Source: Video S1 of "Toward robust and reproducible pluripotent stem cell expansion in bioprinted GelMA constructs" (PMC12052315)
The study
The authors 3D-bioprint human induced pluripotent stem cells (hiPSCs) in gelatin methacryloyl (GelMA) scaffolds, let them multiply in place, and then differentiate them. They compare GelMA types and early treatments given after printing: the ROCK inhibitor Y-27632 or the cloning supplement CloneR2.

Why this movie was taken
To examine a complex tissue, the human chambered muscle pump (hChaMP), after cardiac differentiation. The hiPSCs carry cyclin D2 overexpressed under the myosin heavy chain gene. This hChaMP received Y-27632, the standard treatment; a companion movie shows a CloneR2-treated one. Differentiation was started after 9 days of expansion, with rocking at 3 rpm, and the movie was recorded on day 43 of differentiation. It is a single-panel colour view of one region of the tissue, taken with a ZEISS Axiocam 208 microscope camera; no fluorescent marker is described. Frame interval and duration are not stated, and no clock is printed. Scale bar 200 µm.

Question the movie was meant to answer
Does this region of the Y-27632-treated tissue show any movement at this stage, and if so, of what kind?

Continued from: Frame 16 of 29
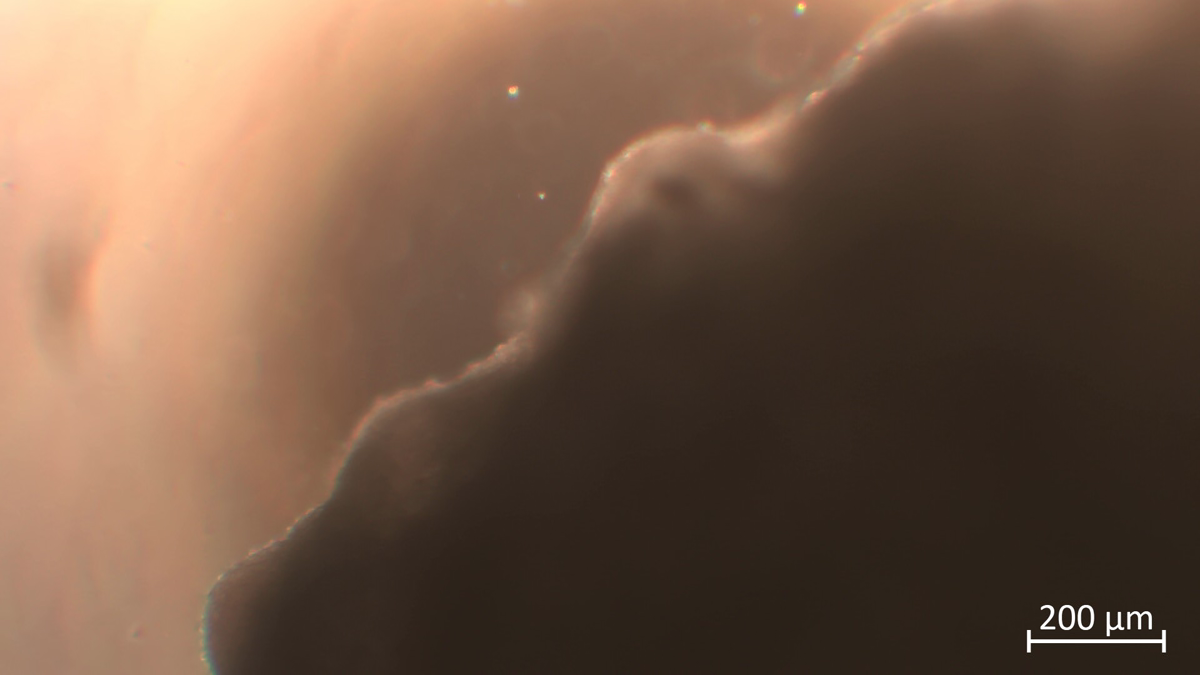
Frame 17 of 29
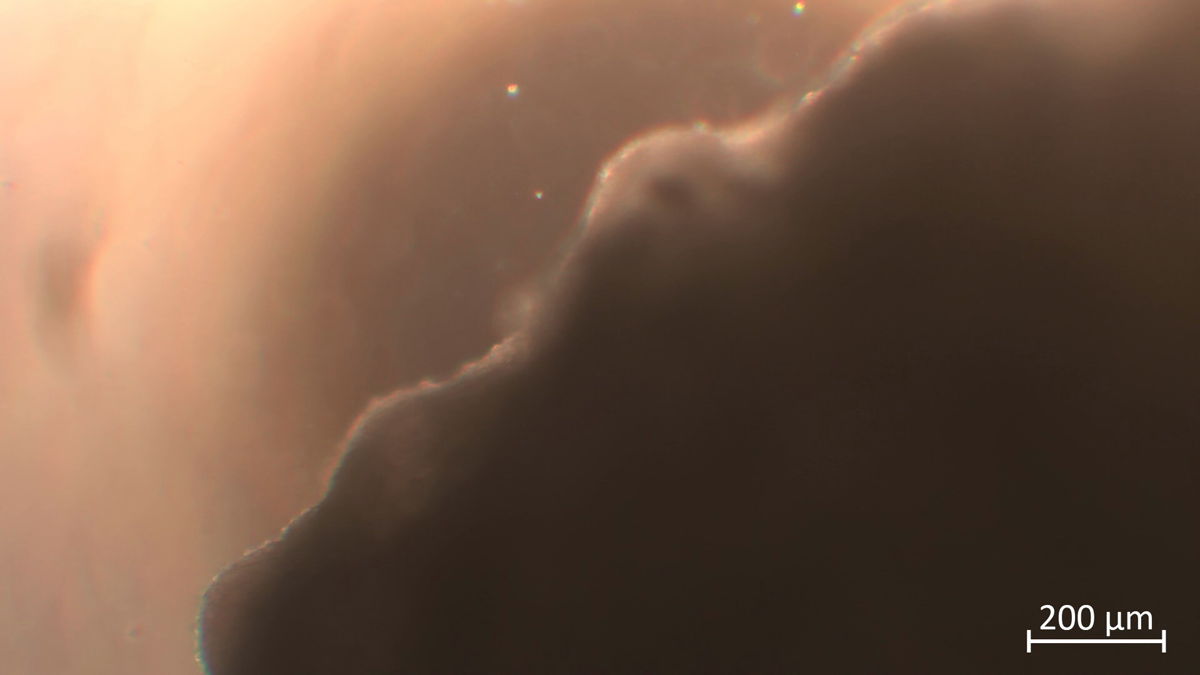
The tissue recoils outward and completes this contraction. The lowest lobe and the shoulder above it move away from the dense body by roughly 8 µm in one interval, and the rest of the margin by about 6–7 µm. The dark patch and the cleft outgrowth return just as far, about 6 µm, and everything reaches its resting place at once. That differs from frames 4 and 9, where the deeper landmarks lagged and the lowest lobe was still partly drawn in, and repeats the complete return at frame 12.

The particle nearest the tissue drifts about 4 µm the same way while the farther one moves less and the blurred shadow hardly moves, which suggests locally stirred fluid rather than a stage shift.

Calcium clearance and cross-bridge detachment in cardiomyocytes probably drive this release, though neither is measured. Recoils now fall at frames 4, 9, 12 and 17, so five frames is the commonest spacing and the weak beat at frame 11 is the one that came early.

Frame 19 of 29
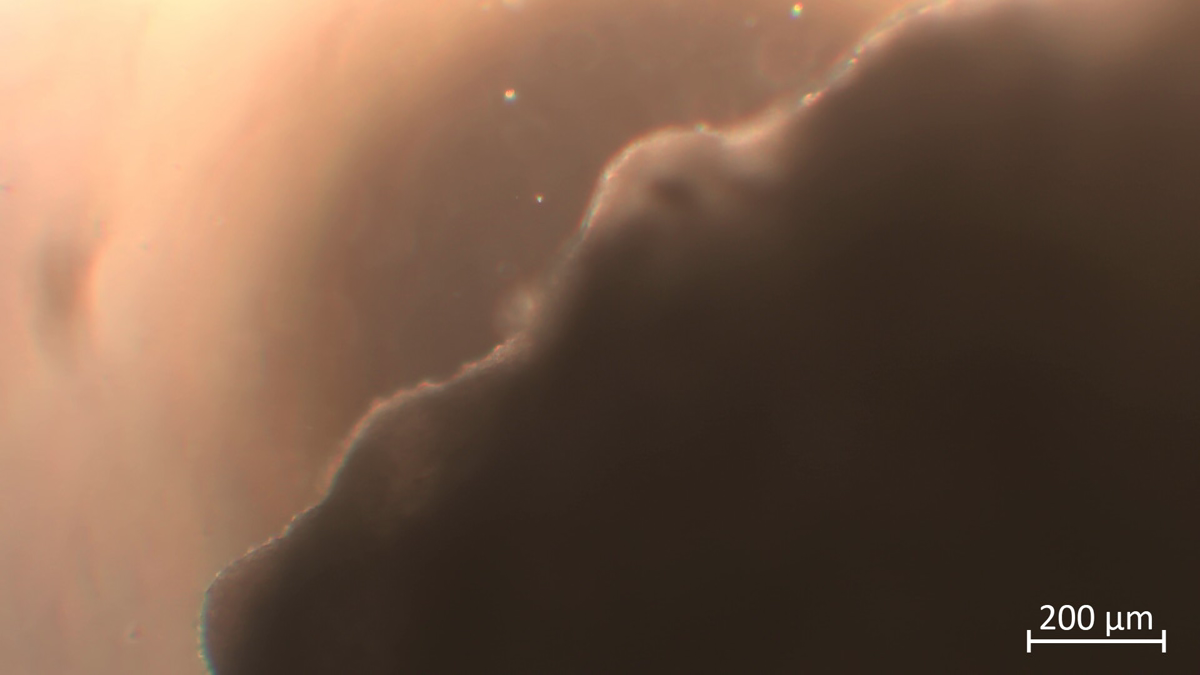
The tissue rests briefly after its recoil, then starts another contraction at the lowest lobe. That lobe eases in by roughly 6 µm over the two intervals and the shoulder, near rim and dark patch by about 3–4 µm, while the edge beyond the translucent lobe has not come in at all. The region thus returns to the uneven shape it had at frame 14, five frames earlier, just before it pulled in fully.

The cleft outgrowth sharpens in the last frame together with the lowest lobe's retreat, so motion in depth accompanies this early part of the stroke. Cardiomyocytes beneath the lowest lobe and the deeper mass may shorten first and tilt the region before the far edge follows, but focus alone cannot show that, and sparse sampling could scramble the order. The two loose particles drift steadily toward the tissue by roughly 6–9 µm, while the far edge does not follow them, so slow fluid flow explains the uneven pull poorly.

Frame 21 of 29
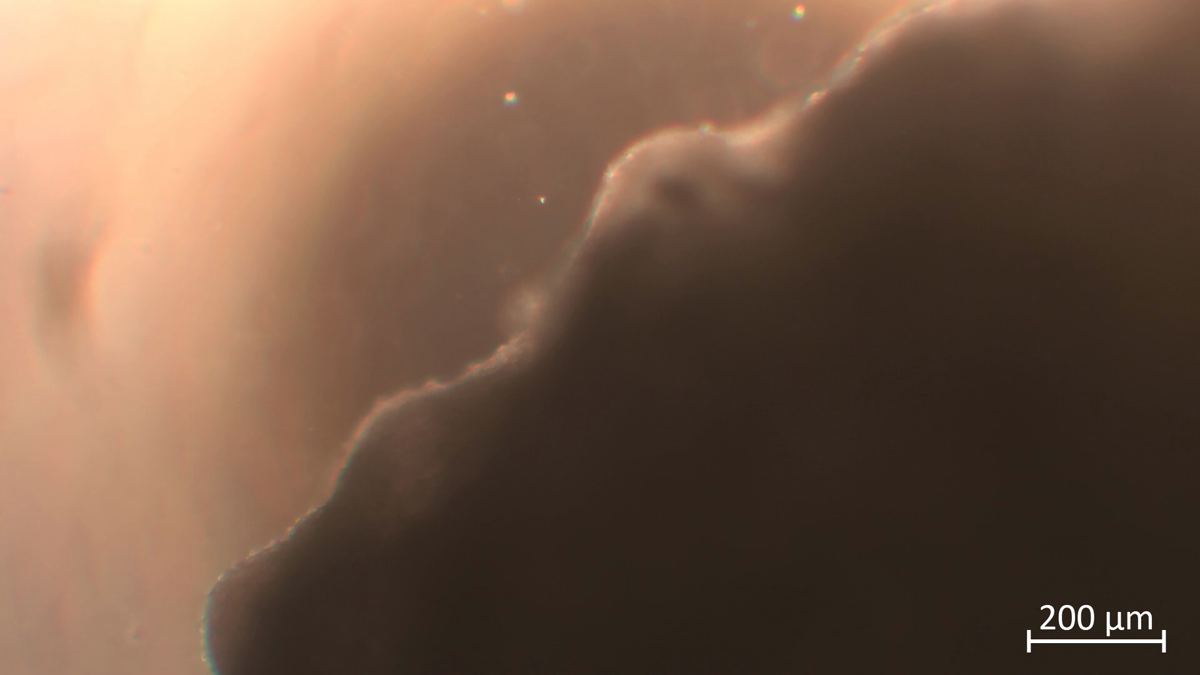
The tissue carries on into full contraction. The edge beyond the translucent lobe and the cleft margin, which had lagged, now draw in by about 7–8 µm, while the lowest lobe adds about 5 µm, for a total near 9–10 µm from rest. The translucent lobe's rim completes its move in the first half and then holds. The dark patch and cleft outgrowth follow by about 4–5 µm, so deeper or out-of-view cardiomyocytes may be dragging the region, with the rim yielding more.

Full inward positions now fall at frames 3, 8, 11, 16 and 21. Apart from the early, weak beat at frame 11, they are five frames apart, which favours slow pacemaker-like depolarization setting the pace, or a faster beat sampled in a repeating pattern. The last two strokes both took several frames to build, from the lowest lobe to the far edge, unlike the first two, which appeared in a single interval.

The loose particles shift only a few micrometres, while the blurred shadow stays put, so a stage shift is unlikely, though fluid could contribute. A recoil should follow.

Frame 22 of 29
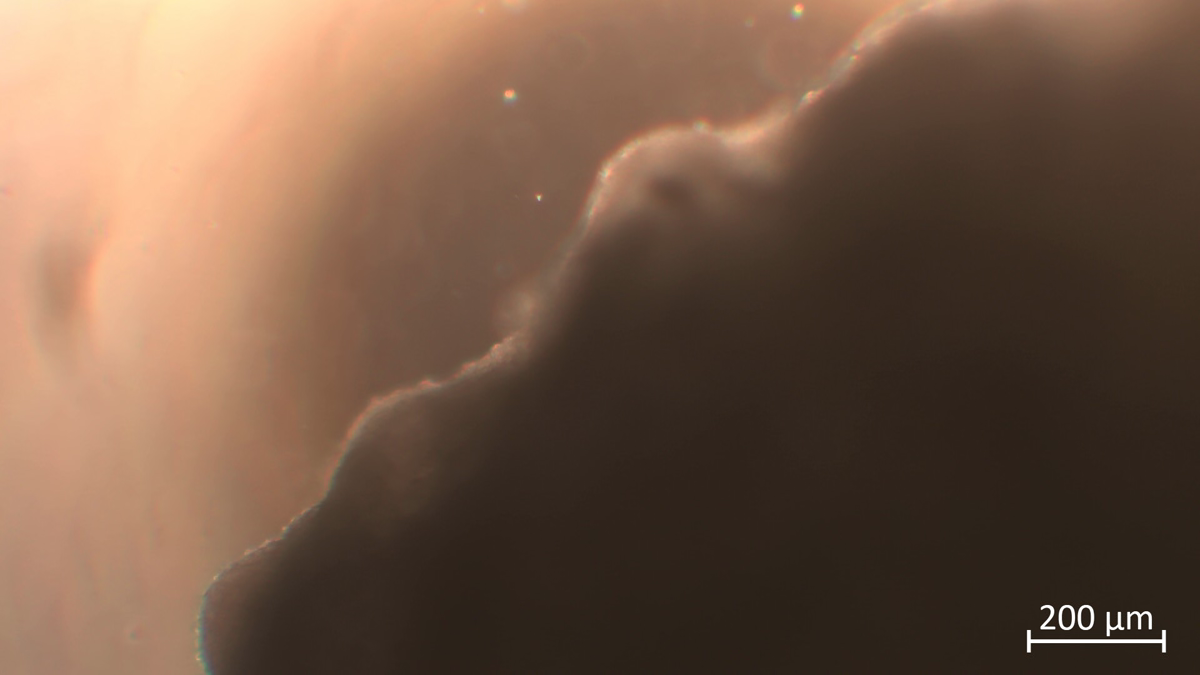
The tissue recoils outward and completes its fifth contraction, so the strokes now look like sustained spontaneous beating. The lowest lobe and shoulder move out by roughly 8 µm in one interval and the rest of the margin by about 6–8 µm, which brings the region back to its resting shape. This repays the inward pull that built up in smaller steps from frame 19, so tension again appears to build more slowly than it is released.

The dark patch and cleft outgrowth return by about 7 µm along with the rim, as they did at frames 12 and 17, whereas they lagged at frames 4 and 9. The region now moves largely as a unit, probably let go by relaxing cardiomyocytes deeper in the mass.

The particles near the tissue also move about 4–6 µm, so stirred fluid or a small shared drift may contribute, though the unequal displacements do not fit drift alone. Recoils fall at frames 4, 9, 12, 17 and 22: all five frames apart except for the early one at frame 12.

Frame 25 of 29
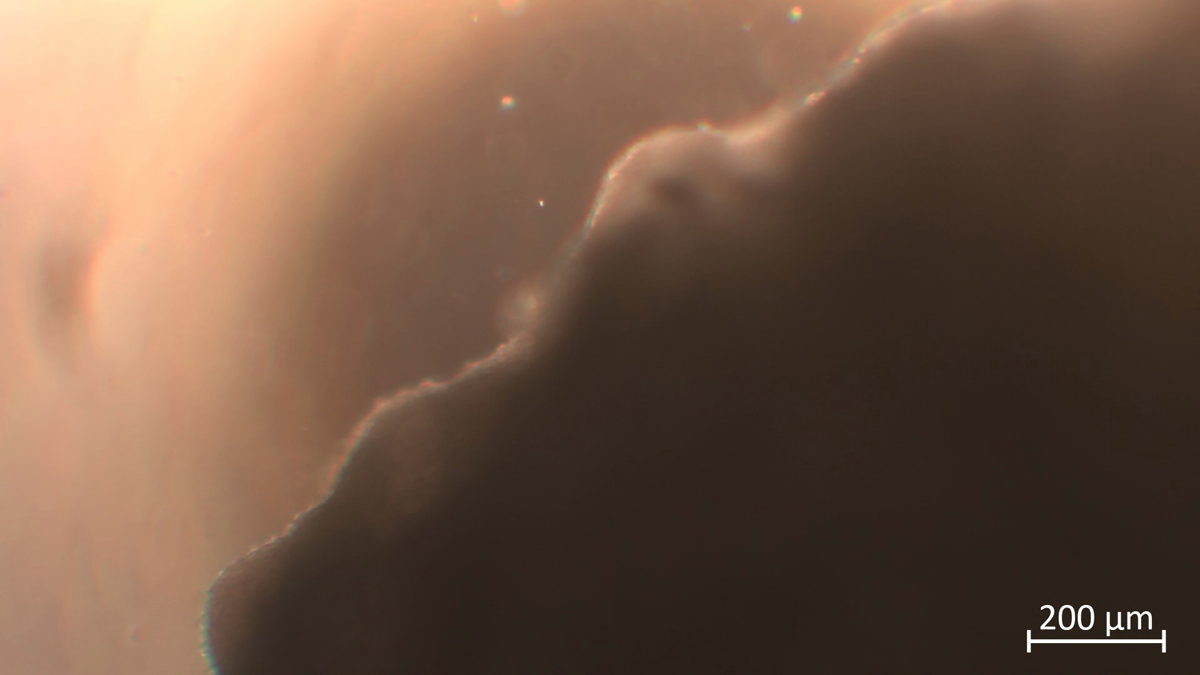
The tissue rests after its fifth recoil, then abruptly begins a sixth contraction. The region stays within about 2–3 µm through the pause. In the last interval the lowest lobe draws in by roughly 11 µm, the shoulder above it by 8 µm and the near rim of the translucent lobe by 7–8 µm, while the edge beyond that lobe moves only about 4 µm. The dark patch follows by about 5 µm, so the pull reaches beyond the rim.

The cleft outgrowth remains soft through the pause and sharpens in the same interval as the margin moves. Motion in depth and the inward pull therefore belong to one event here, with no sign that deeper cells move first. The loose particles drift about 9–10 µm over the interval, partly while the tissue rests, so a slow current explains this sudden, uneven shift poorly.

Once more the lowest lobe leads and the far edge follows less, so the cardiomyocytes driving the lower part of the mass probably engage strongly first. The tissue is now almost fully drawn in, five frames after it was at a similar stage at frame 20.

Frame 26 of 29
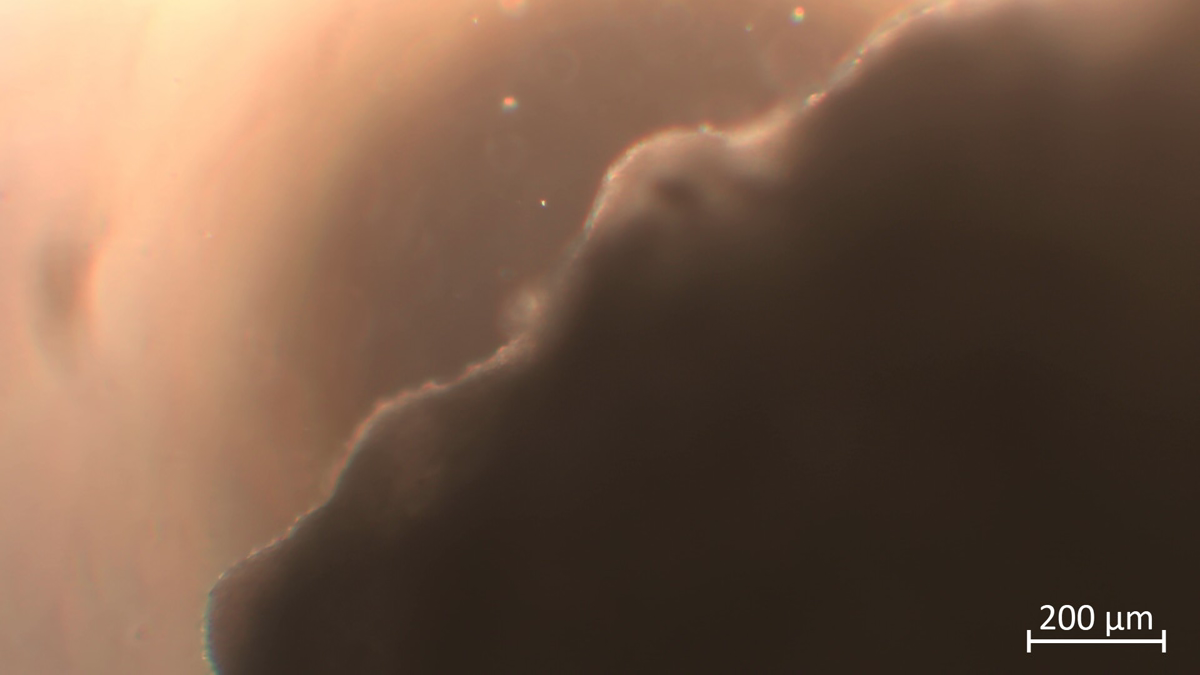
The tissue keeps pulling inward instead of recoiling, so the sixth contraction is continuing toward its peak. The lowest lobe, the shoulder above it and the edge running up to the cleft advance roughly another 4 µm, and the cleft outgrowth moves by a similar amount and is at its sharpest. The rim and dark patch of the translucent lobe shift only 2–3 µm.

Cardiomyocytes in different parts of the mass may be engaging or peaking at slightly different times, with the lower margin still being drawn in while the upper lobe has nearly finished. That resembles the two preceding full strokes, peaking at frames 16 and 21, which built over several frames, more than the first two, which reached full size in one interval and began to recoil in the next.

The loose particles move about 3 µm the same general way, so drift or stirred fluid could account for much of this small step, although the blurred shadow stays put. Only a recoil can show that this stroke, too, reverses.

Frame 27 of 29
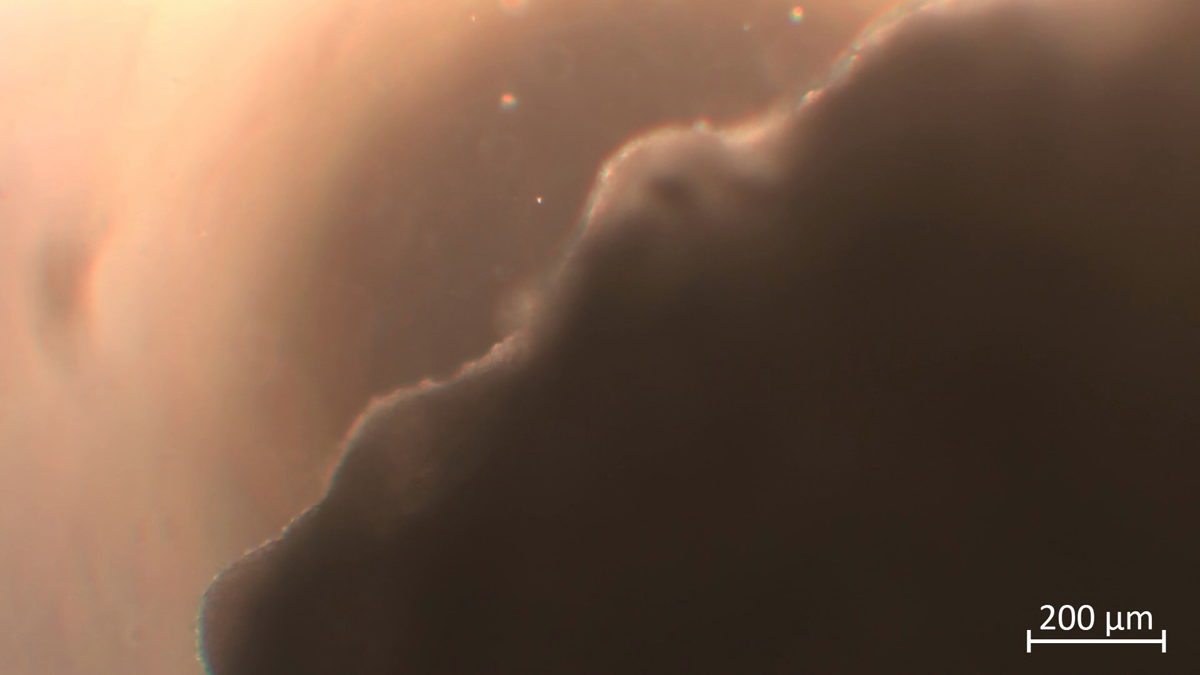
The tissue recoils outward and completes its sixth contraction, so the weak pull at frame 26 was part of a beat rather than drift. The shoulder above the lowest lobe, the lowest lobe itself and the near rim of the translucent lobe all move out by roughly 9 µm in one interval, undoing a pull built over two. The cleft outgrowth and the dark patch return by about 7 µm, and the outgrowth blurs again, so relaxation reverses the motion in depth as well, with the rim yielding a little more.

Cardiomyocytes in the mass are probably clearing calcium and releasing cross-bridges nearly together, though neither is measured. Recoils now fall at frames 4, 9, 12, 17, 22 and 27. The last four are exactly five frames apart, as were the first two, so the only break in the pattern is the early, weak beat at frame 11. This supports a steady underlying pacemaker, or a faster one that the frames sample in a repeating pattern.

The nearest particle moves about 7 µm the same way and the farther one less, while the blurred shadow stays put, consistent with fluid stirred by the tissue, although a current could contribute.

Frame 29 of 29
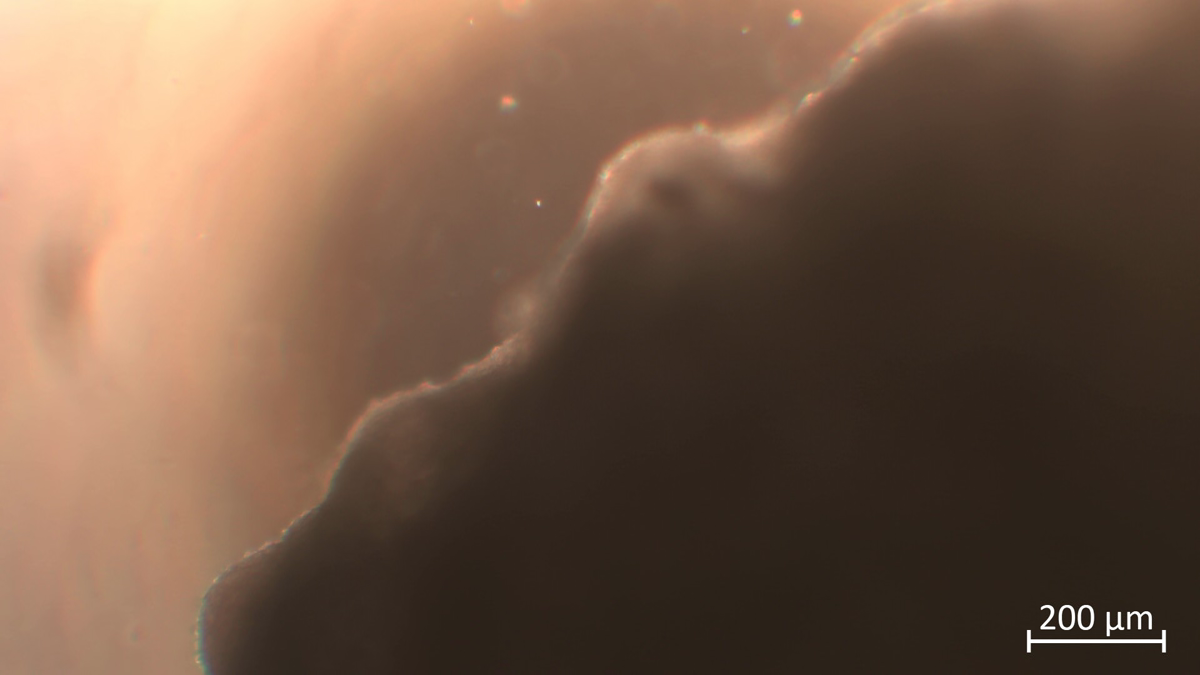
The tissue rests after its sixth recoil, and the movie ends before another stroke begins. Nothing moves by more than about 1 µm at first. In the last interval the whole region, from the lowest lobe to the cleft outgrowth, slides together by 3–5 µm. The nearest particle moves about as far in a similar direction, so drift could explain this. A similar small slide at frames 2 and 7 came just before the first two strokes, so it may also be the first hint of the next pull. With most strokes five frames apart, the next full inward position would be due around frame 31.

This region therefore does move at day 43: six inward strokes, one of them weak and early, each followed by recoil. Spontaneous beating of coupled cardiomyocytes, probably including some deeper in the mass, is the best explanation, with the rim stretching passively. In earlier hChaMPs, optical mapping showed contiguous muscle function and the tissue pumped liquid [PMC10636629]. Here the strokes displace the margin by only about 5–11 µm, and the movie shows neither pumped volume nor calcium. Without a known frame interval, the true beat rate stays open, and fluid motion may add to individual shifts.

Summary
Cardiomyocytes grown from printed hiPSCs probably drive this tissue: depolarization releases calcium, sarcomeres shorten, and gap junctions and shared matrix spread the pull. Y-27632 would have acted much earlier, on hiPSC survival. The frames show only the mechanical result.

The lobed margin reached inward positions at frames 3, 8, 11, 16, 21 and 26, and recoiled by frames 4, 9, 12, 17, 22 and 27. The pull was about 9–11 µm at most at the lowest lobe in the strongest strokes and about 5 µm in the weak one at frame 11. The lowest lobe usually moved most and the translucent lobe's dark patch less, so the rim probably stretches as deeper tissue pulls. The first two strokes appeared in one interval and relaxed over three; the last three full strokes built over two or more and released in one. Rests were clearest at frames 6–7, 12, 17–18, 22–24 and 27–29. By frame 29 the margin was almost back at its frame 1 position, while a loose particle had drifted roughly 50 µm. The tissue therefore oscillated about a stable resting shape.

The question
Yes, this region moves. The motion is repeated, reversible contraction and relaxation, best explained by spontaneous beating. The pairs 3–4, 8–9, 16–17, 21–22 and 26–27 show it best. The shapes recur most closely every five frames, but the early weak beat and the unknown interval mean that this is an apparent rhythm: it could be the true one, or a faster beat sampled sparsely. The background shadow stayed put, so a stage shift is not the cause. The nearest particle swung with the strokes, by less than the margin, as expected if the tissue stirs the medium, though a current is not fully excluded. The cause is inferred, since calcium and voltage are unmeasured. One view cannot show whole-organ synchrony or pumping. The companion CloneR2 tissue also moves back and forth, by several micrometres and roughly every four to five frames, but one region of each cannot rank the treatments.

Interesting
First, the tissue passed through the same uneven shape, with the lowest lobe drawn in and the edge beyond the translucent lobe out, after the peak at frames 4 and 9 but before it at frames 14 and 19. The lower part of the mass may contract first and relax last. More likely, sparse frames caught different beats at shifting moments, so the apparent change from fast rise to slow rise is not a real change in contraction. Confidence in the repeated shape is high and in its cause low to moderate. Fast video of the same region, with calcium or voltage imaging, would settle it.

Second, the weak beat at frame 11 came three frames after the previous stroke. It could be a premature beat with a smaller calcium transient, or another sign of sparse sampling. Confidence that the movement is real is high, because every tracked part of the region took part; confidence in an early beat is low. Pacing and calcium imaging would test it.

Third, the cleft outgrowth sharpened with the inward pull, most at frames 3, 8, 20 and 25–26, and blurred at rest, yet it was already soft at frames 11 and 16 while the margin was still drawn in. The tissue therefore also moves in depth, not exactly in step with the sideways pull. Together with the larger travel of the lowest lobe, this suggests a softer rim dragged by deeper muscle. Confidence is moderate for uneven deformation and low for its cause. Volumetric imaging, indentation and sections stained for troponin and collagen would help, with blebbistatin testing whether the motion requires myosin.

